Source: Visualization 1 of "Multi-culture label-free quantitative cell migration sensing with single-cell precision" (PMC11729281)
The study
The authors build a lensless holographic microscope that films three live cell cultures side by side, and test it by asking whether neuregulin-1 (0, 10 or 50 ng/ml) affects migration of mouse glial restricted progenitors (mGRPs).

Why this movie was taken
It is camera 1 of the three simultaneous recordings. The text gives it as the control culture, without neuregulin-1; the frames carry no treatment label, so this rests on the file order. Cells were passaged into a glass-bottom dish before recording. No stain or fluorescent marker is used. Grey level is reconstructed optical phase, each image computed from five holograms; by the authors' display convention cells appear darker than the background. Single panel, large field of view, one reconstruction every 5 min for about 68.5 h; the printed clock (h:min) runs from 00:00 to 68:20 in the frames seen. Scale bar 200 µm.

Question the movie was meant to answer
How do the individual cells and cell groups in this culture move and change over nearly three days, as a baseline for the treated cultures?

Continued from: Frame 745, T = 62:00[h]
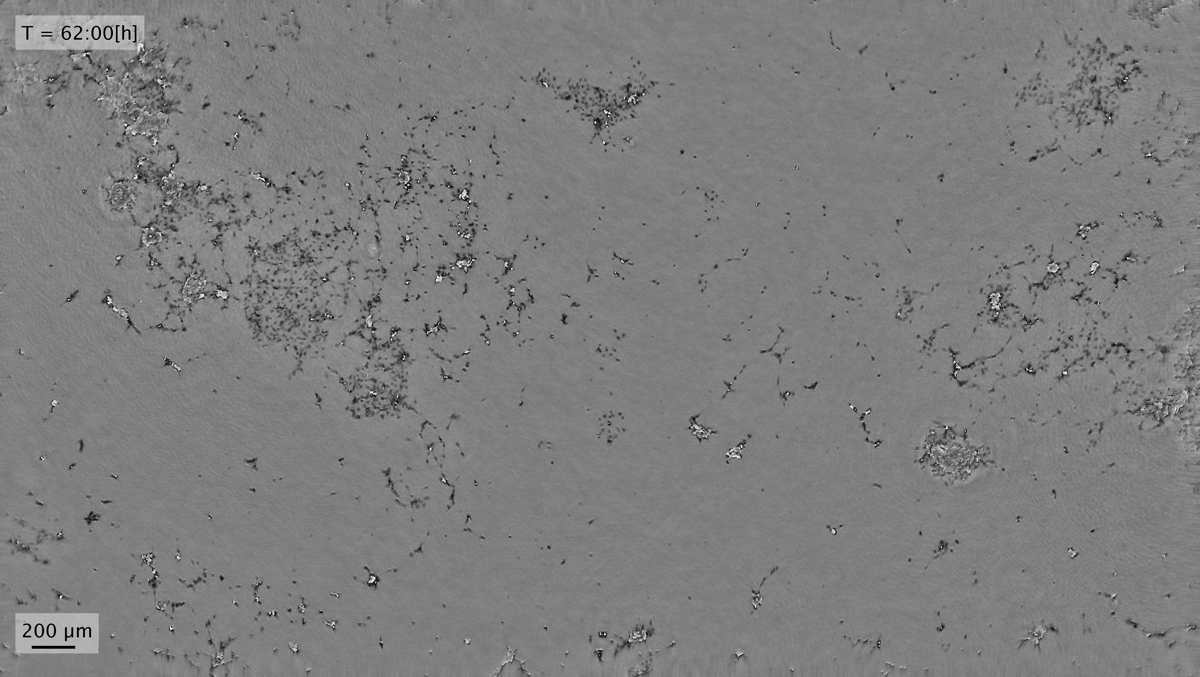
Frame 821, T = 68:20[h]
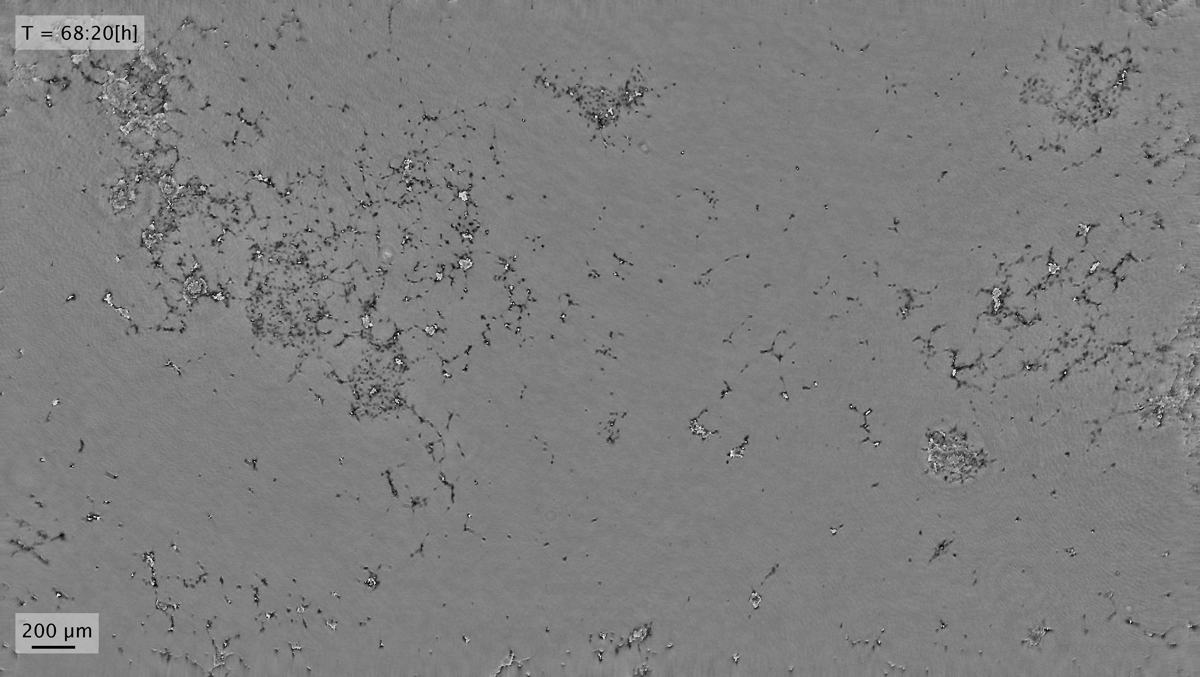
The progenitors keep reversing their contacts to the end, and retraction and regrouping now outweigh spreading in several places. Around the colony's lower lobe, cells leave a bare gap and line its rim as a ring by 68:20, while the lobe loses its even spacing and forms small clumps; local adhesion is probably overriding contact repulsion. The evenly spaced left-central patch persists, but its upper edge blends into neighbouring strings, so the sharp boundary I described at 62:00 was partly temporary.

The right-hand mass, after many hours of slow settling, draws in by about a tenth and its fringe thins after about 65:00. The curved strand from the branched clump nearby breaks, leaving the row of cells it had joined behind, consistent with tension parting a weak contact. Spreading still occurs: in the lower left, cells draw out long, crossing processes.

The colony's outward-facing limits hold. Over nearly three days, this presumed control culture shows constant local movement without collective advance of the colony. The number of separate bodies that can be resolved rose by about a third to 14:20 and then fell back near its starting value; merging and thickness changes affect that count, so phase alone cannot show how much division or death contributes.

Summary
Glial progenitors move by gripping the dish, extending processes and pulling with actomyosin, while adhesion to neighbours holds them in groups. In this presumed untreated culture, the groups were repeatedly rearranged but stayed in place. At 00:00, many colony cells formed branched strands beside a thick mass. By 14:20 the strands had largely become small, separate, evenly spaced bodies, several clumps had flattened, and a few small groups had spread outward, one to roughly three times its area, consistent with released contacts. From about 16:40 to 26:40, cells and aggregates drew into compact, over-thick clumps, and some merged, probably because cohesion and tension outweighed grip on the dish. After about 29:50 the balance varied by place and often reversed: the paired bodies low in the thick mass fused by 45:20, then frayed by 52:30. The right-hand mass changed more steadily, contracting and heaping up until about 24:30, then slowly flattening inside a lasting fringe of cells. By 68:20, strings and branched groups were again common. Adhesion, tension and contact repulsion are inferred, since phase shows none of them directly.

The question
The movie answers this partly. It clearly shows the group-level baseline: 00:00, 14:20, 42:50 and 68:20 show the main colony, the small upper group and the right-hand groups in nearly the same places, with their interiors rearranged. Cells and small groups extend, shorten, join and separate; small groups spread by about 100 µm or less in the first half-day, but the main colony does not advance as a front. Well-isolated bodies can be followed for hours: over six hours a typical one ends only about 5-9 µm from where it began, near the limit of this movie's resolution, while the fastest tenth end roughly 20-50 µm away. Some of the slow ones may be debris or dead cells. Cells in crowded areas lose their identity between frames, so colony speeds and persistence cannot be read this way. Treatment is not labelled, and this dish alone cannot show an effect of neuregulin-1.

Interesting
First, distant groups change form at similar times: scattered by 14:20, compact by 26:40, more branched by 68:20. A cause shared within the dish, such as recovery from passaging or changing medium, could drive this. The companion recordings argue against one common instrument drift for the thickening: over-thick area peaks near 24-28 h here, is lowest near 24 h and high near 40 h in the second dish, and hardly changes in the third. The number of resolved bodies rises and then falls in all three, peaking near 15, 26 and 32 h. I am fairly sure of the pattern, but not the cause; the dishes also differ in density and treatment. Logged medium and temperature, with nuclear and viability labels, would test it.

Second, progenitors of the main colony stay in a patch despite open substrate, and some keep even spacing within it. Contact repulsion, known in oligodendrocyte progenitors (PMC5903643), combined with local attraction or deposited matrix could explain this. I am confident of the pattern, but unsure of the mechanism. Tracking labelled cells, staining matrix and replating on uniform laminin could separate these.

Third, the right-hand mass changes from a broad, thick sheet to a compact heap by about 24:30, then to a flatter, granular body by 68:20, with small bodies around its edge from about 11:10 onward. It could be a living aggregate that contracts, then settles and releases cells, or one breaking down. My confidence in living cells is low to moderate; viability dyes, nuclear labels and myosin inhibition would help decide.

